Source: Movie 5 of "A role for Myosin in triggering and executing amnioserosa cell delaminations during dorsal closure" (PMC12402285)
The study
The authors film living Drosophila embryos during dorsal closure, when the epidermis closes over the amnioserosa, a flat extra-embryonic epithelium. Some amnioserosa cells delaminate (leave the sheet basally) before closure ends; the authors study the cytoskeleton and signals involved, and alter Myosin activity in other embryos.

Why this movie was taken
To follow activity of the small GTPase Rho in live amnioserosa without altered Myosin activity. Genotype AS-GAL4, ECad:mT; aniRBD:GFP; no UAS transgene is listed. Red is E-cadherin:mTomato, marking cell junctions. Green is aniRBD:GFP, the Rho1-GTP-binding domain of anillin fused to GFP, reporting active Rho. Single merged panel; each frame is a maximum projection of the 3 most apical confocal planes, 1 µm apart, every 30 s, printed clock 0 to 19.5 min. Scale bar 10 µm.

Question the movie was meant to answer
Where and when is Rho active in amnioserosa cells, including any that leave the tissue?

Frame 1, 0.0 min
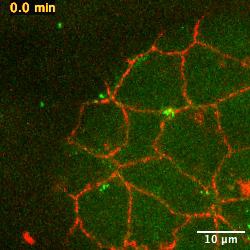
The amnioserosa is a thin sheet of large, flat cells held together by E-cadherin junctions. During dorsal closure its cells pulse and shrink apically, helping to draw the epidermis over them, and a minority leave the sheet basally. In many epithelia, GTP-loaded Rho1 activates Rho kinase and formins, which promote Myosin II contraction and actin assembly. AniRBD:GFP binds Rho1-GTP, so local enrichment above its diffuse cytoplasmic pool reports where contraction is likely being licensed. Myosin itself is not labelled here. With Myosin activity unaltered, the movie asks whether Rho switches on in pulses, at junctions or across the apical surface, and whether a leaving cell differs from its neighbours.

At this moment active Rho is sparse and local. Most apical surfaces carry only diffuse sensor, while one strong cluster sits where three cells meet, and smaller foci lie near other junctions and vertices. The cells keep broad, polygonal apices with largely continuous, sometimes wavy E-cadherin borders; the waviness suggests that some junctions are under little tension. No cell fully in view is clearly constricting or leaving. The bright cluster could be a starting contractile patch or a passing pulse, which one frame cannot distinguish, and Rho activity deeper than these apical planes would be missed.

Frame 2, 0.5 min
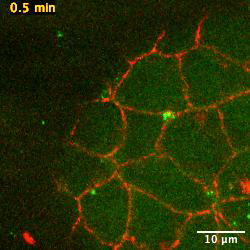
Active Rho is already separating into a site that lasts and sites that turn over. The cluster where three cells meet keeps its place on the vertex and stays about as bright, so Rho1-GTP there is held, or continually renewed, for at least 30 s. The weak band inside the border of the large cell above it has mostly faded, and the small patch in the lower-left cell is now a compact focus nearer its junction. Such quick changes fit local Rho activation by GEFs and shut-off by GAPs, though small sensor-bearing vesicles could also move like this.

The cells around the vertex have not measurably constricted, so persistent Rho has not yet visibly changed their shape. The junction between the two large upper cells has bent and its E-cadherin looks patchier, probably because slack membrane buckles as neighbours pull unevenly; a slight change in focal depth could add to the patchiness. No cell is visibly leaving.

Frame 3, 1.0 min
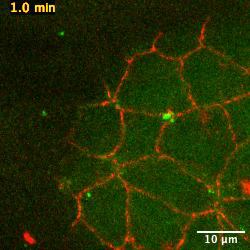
Rho activity at the three-cell vertex persists for a full minute without pulling the surrounding cells inward. The total aniRBD:GFP there is steady, with a small satellite just below, while E-cadherin bulges slightly on the side of the large upper cell. Rho1-GTP is therefore probably being held at a constant level, though a folded membrane or sensor-rich vesicles at the vertex could look similar.

The nearby apices instead widen. The large upper cell's right-hand border shifts outward by roughly 1 µm and straightens, and the cell to the lower right of the cluster bows its far border outward. This fits a relaxation phase, or stretching by neighbours, and the straightening shows that the earlier bend was reversible slack.

Elsewhere, the focus in the lower-left cell persists but moves about 1 µm. A weaker one also persists in the right-hand tip of the long cell below, next to a junction where several cells meet, while foci farther right disappear. No cell is visibly leaving.

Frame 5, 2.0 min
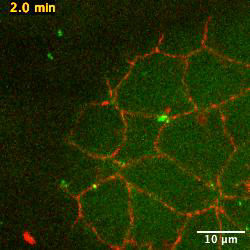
Rho activity now shows two behaviours: a bright pool that holds its place at the three-cell vertex, and small foci that move or fluctuate yet often endure. The vertex cluster stays bright but slips about 1 µm along the junction toward the small central cell, while the adjacent E-cadherin bulge resolves into a separate spot. Active Rho may be remodelling this vertex, perhaps with junction material being internalised, but a sensor-rich membrane fold remains possible.

The focus in the lower-left cell moves about 2 µm onto its upper border and stays there, overlapping E-cadherin. Such compact travel fits a vesicle or a moving Rho patch. Another focus lights up at the central cell's lower-left corner at 1.5 min and is about half as bright by 2.0 min, and the one in the right-hand tip of the long cell below is still present.

The central cell narrows slightly, within the range of ordinary pulsing. The large upper cell's upper-left vertices and right border shift together, so it is now being displaced by its neighbours more than widening. No cell is visibly leaving.

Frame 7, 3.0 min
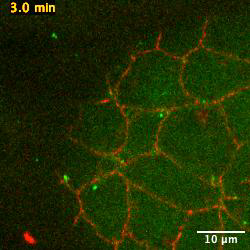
The Rho-rich cluster at the three-cell vertex is breaking up. By 2.5 min it has dimmed and split in two, and at 3.0 min only a small focus remains, just inside the central cell, while the neighbouring E-cadherin spot has disappeared. Rho inactivation by GAPs, internalisation of sensor-bearing membrane, or movement below these apical planes could each explain the loss. The central cell's lower-left corner keeps a weaker focus throughout, so Rho activity at its vertices is reduced but not gone.

A different pattern emerges in the large upper cell: aniRBD:GFP rises diffusely across the lower middle of its apex, away from junctions. Its lower border has moved inward by about 1 µm and its lower-right corner by more, and its apex is about a tenth smaller than at 2.0 min, so this is probably an early medial Rho pulse with modest apical contraction. Shared tissue movement could contribute, and one frame cannot establish cause.

The lower-left focus did not stay on its junction; it has returned to the cell interior, favouring a mobile vesicle. No cell is visibly leaving.

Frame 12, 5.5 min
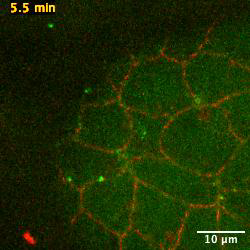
Rho activity now shows itself as brief, asynchronous pulses across individual apices. The diffuse medial rise in the large upper cell fades by about 4 min; a similar one appears in the cell right of the central cell at 3.5 min and is nearly gone 30 s later. This turnover fits cell-autonomous cycles of Rho activation and inactivation. Neither cell keeps shrinking: the upper cell mostly shifts, flattening only slightly, and its neighbour rounds up.

The old vertex remnant in the central cell lasts until 4 min, and the focus at its lower-left corner until about 4.5 min. By 5.5 min the central cell has small new medial foci and renewed weak signal at that corner, but no clear narrowing beyond that of its neighbours. Rho also gathers at the vertex below the two upper cells, as the junction between them straightens, probably under rising tension.

The lower-left focus has moved back onto its border, again like a vesicle. That cell widens by about 1 µm with almost no change in area, so it is being reshaped more than relaxed. At the right-hand multicellular junction, a focus reappears from 4.5 min. No cell is visibly leaving.

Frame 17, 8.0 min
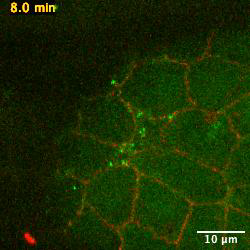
The central cell now narrows while Rho activity concentrates on it and on the narrow end of its lower-left neighbour. Its small medial foci persist to 6.5 min while active Rho rises as a band near the vertices below. By 7 min this band has resolved into bright foci, with more in a row along the central cell's left border, and by 8 min foci reach its upper corners. Meanwhile this cell shortens by more than 2 µm and loses roughly a third of its apical area, mostly between 6.5 and 8 min, and its right-hand E-cadherin border turns diffuse. Probably repeated Rho activation is now driving contraction at its junctions and apex, making it the best candidate to leave. The loss exceeds the roughly tenfold smaller-scale changes of ordinary pulsing next door only if it lasts, and tilting could contribute; the cell remains apically exposed.

Other sites stay transient: Rho at the vertex below the upper cells fades by 6.5 min, and the right-hand neighbour fires medial pulses at 6.0 and 8.0 min. Similar compact foci drift beyond the visible cells, so the mobile lower-left "vesicle", gone by 6 min, may have been a particle outside the sheet.

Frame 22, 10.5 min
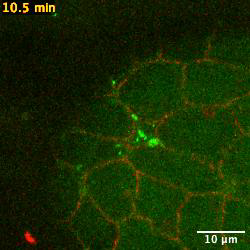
The central cell is now contracting apically while active Rho builds up inside it, which strengthens its case as the cell that will leave. Its medial focus near the left border enlarges by 9.5 min and becomes a cluster by 10 min. A second accumulation appears at the lower-right vertex at 9.5 min and is the brightest site in the tissue by 10.5 min. Over the last minute the right border moves inward and the upper border bows in, so the apex loses about a quarter of its area as neighbours' corners advance, and about a third since 8.0 min. The focal Rho signal summed over the cell rises about sixfold in the same period. Crowding a fixed pool of foci into a smaller apex would not raise that sum, so sensor is being newly recruited, consistent with Rho driving Myosin contraction. Much of this build-up follows the narrowing already seen by 8 min, so Rho could equally be reinforcing a contraction already begun.

The right-hand neighbour's medial patch is gone by 8.5 min, whereas the foci in the narrow lower-left neighbour persist and dim only at 10.5 min. The central cell's right border is sharp again, so its earlier diffuseness was temporary, not junction loss. With E-cadherin still around its apex, the cell has not left.

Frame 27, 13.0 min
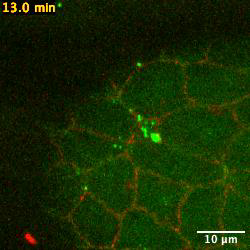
The central cell keeps a compact, Rho-rich apex for the whole interval and goes on shrinking, now more gradually, from about 31 to 23 µm². Its medial foci and the bright accumulation at its lower-right vertex never switch off; by 13.0 min they crowd into an irregular line across a smaller apex. The total focal signal rises by only about a fifth, so most of the extra density now comes from packing. The lower-left corner shortens toward this activity from about 11.5 min, and the short junction between the narrow lower-left neighbour and the cell below stands out beneath it; no new contact between neighbours is established yet. Sustained Rho is probably acting as a ratchet, preventing relaxation between contractions while neighbours close the gap.

The surrounding cells behave differently: diffuse medial Rho rises in the right-hand neighbour near 11.5 min and in a cell further below at 12.5 min, each largely fading within about 30 s. The two foci in the narrow lower-left neighbour persist, yet that cell does not close, so lasting foci alone are not enough. E-cadherin still outlines part of the central apex; extrusion is not complete.

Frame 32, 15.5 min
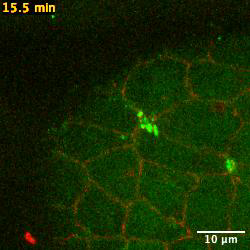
The central cell is collapsing its remaining apex around sustained active Rho. The bright accumulation at its lower-right vertex closes on the medial foci by about 14 min, and together they form an oblique band roughly 5 µm long that breaks into tightly packed foci by 15.5 min. Neighbouring apices now press close around it, and its apex shrinks from roughly 23 to 14 µm². Only scraps of E-cadherin are traceable at its edge, but the label has faded by half across the tissue, so this does not show junction loss. The total focal Rho signal still rises by about a quarter to a third, so Rho is probably still promoting contraction, although crowding contributes to its density. Basal exit lies below these planes.

A second Rho site flares at the multicellular junction to the right, where weaker foci came and went in the first minutes. It begins as a haze by 13.5 min, becomes a compact bright focus by 14.5 min and persists for at least another minute. The short border at the lower neighbour's right-hand tip shortens there by roughly 1 µm. It outlasts most earlier pulses, but could be a contracting vertex or the small apex of another departing cell. The paired foci in the narrow lower-left neighbour reduce to one.

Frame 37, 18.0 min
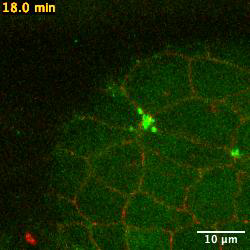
The central cell has almost lost its apex, and its active Rho is condensing instead of switching off. The roughly 5 µm band of foci draws together from about 16.5 min into a dense core 2–3 µm across, with one focus on either side, while the total focal signal stays level. Neighbouring E-cadherin borders now converge on it like a rosette, and the focus in the narrow lower-left neighbour comes about 2 µm closer, so surrounding cells are probably being drawn in as the apex shuts. Rho-driven contraction is the likely cause, but with the total no longer rising, packing of leftover membrane could account for the brighter core. Basal exit is still not visible.

The right-hand Rho site has now lasted over four minutes. It shrinks from a patch 2–3 µm long, falls to about half its signal as it briefly splits at 17–17.5 min, and ends as a compact, partly recovered focus where junctions meet. This fits closure of a second small apex, but no cell outline is seen inside it, and a contracting vertex would look the same. A weaker Rho cluster persists from 16 min beside the upper cell's left corner, without obvious constriction.

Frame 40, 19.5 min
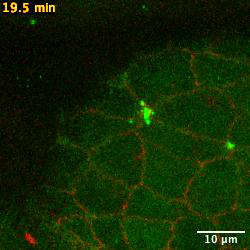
The central cell ends the movie with its apex nearly shut and its Rho still active but beginning to decline, so complete exit is not shown. The focus on its lower right merges into the core by 19.0 min, and by 19.5 min the core is a narrow streak about 3–4 µm long, with the opposite focus still separate. The total focal signal, level until 18.5 min, drops by about a quarter over the last minute. This could be the start of Rho shut-off or the core sinking below the apical planes. Remaining Rho is probably still tightening the last membrane, although packed remnants could hold sensor without ongoing contraction. The focus in the narrow lower-left neighbour stays about 3.5 µm away, so its earlier approach has stalled.

The right-hand site also persists, now for over five minutes, as a compact focus where borders converge. It comes about 1 µm closer to the central cell, but this only restores their separation of 14.5 min, so the neighbour between them is fluctuating, not steadily shortening. Whether this is a second delaminating cell remains unresolved.

Across this movie, Rho pulses briefly in several apices but builds up and persists in the cell that closes; Myosin's contribution remains an inference.

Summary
The amnioserosa is an epithelium joined by E-cadherin junctions. In many epithelia, Rho1-GTP promotes Myosin contraction, so the aniRBD:GFP sensor suggests where contraction may be licensed. From 0 to 5.5 min, apices stayed broad. A strong Rho cluster sat on the central cell's upper-right vertex, then broke up from 2.5 min and left a remnant until 4 min; a weaker focus marked its lower-left corner from 1.5 to about 4.5 min. Diffuse medial rises in neighbours came and went within 30 s to about 1 min, without lasting constriction.

From 6.5 to 8 min, active Rho gathered at the central cell's left border, corners and the vertices below, and the apex lost roughly a third of its area. From 8.0 to 10.5 min its focal Rho signal rose about sixfold while the apex lost another third, with a bright accumulation at its lower-right vertex. Rho then stayed on as the apex shrank to about 23 µm² by 13.0 min. By 18.0 min the foci had condensed into a core ringed by converging neighbours. At 19.5 min the apex was nearly shut, and Rho was still active but about a quarter weaker than a minute earlier. A second site, at a multicellular junction to the right, flared from about 13.5 min.

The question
Partly answered. Active Rho is patchy in time and place: a diffuse pool everywhere, brief medial pulses in some ordinary cells, and foci at junctions and vertices. The right-hand neighbour pulsed at 3.5, 6.0, 8.0 and 11.5 min, each lasting about 30 s; these 2–3.5 min intervals fall within the known 1.5–6 min range of medial Myosin pulses in this tissue (PMC4656187). In the one clearly closing cell, Rho instead persists: modest foci accompany the first narrowing, and most of the build-up follows it. Its apex fell by nearly 90% in all, whereas neighbours fully in view lost roughly 15–40%.

Crowding cannot explain the rise to 10.5 min, because the summed signal grew, but it may explain much of the later density. This is still association, not causation: Myosin is unlabelled here, although in a companion movie of the study Myosin also gathers around a small closing apex. Small foci also last in the narrow lower-left neighbour, which does not close. Basal exit lies below the imaged planes, complete delamination is not shown, and one cell cannot establish a rule.

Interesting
1. Rho marks two of the central cell's vertices minutes before it closes. This might predispose that cell to leave, or be chance. Low confidence, because both faded first and other junctions also carried foci. Test: score vertex Rho before many delaminations, or activate Rho optogenetically at one vertex.

2. Active Rho is lopsided. It forms separate foci, brightest at the lower-right vertex from 10.0 to 13.5 min, rather than an even ring. Meanwhile the lower-left corner withdraws from about 11.5 min, leaving from about 14 min at most a 1–2 µm contact between left and lower neighbours, too short to prove neighbour exchange. The asymmetry is clear; its mechanism is uncertain. Test: image Rho with Myosin in full depth, and ablate individual vertices.

3. The second site stays active for over five minutes where borders converge, with no clear cell inside. Weak foci had come and gone there since 0 min, and the adjoining border shortened. It could be another departing apex or a contracting multicellular junction. Unresolved. Test: mosaic membrane labelling and deeper, longer imaging, which would show whether a cell body lies below.

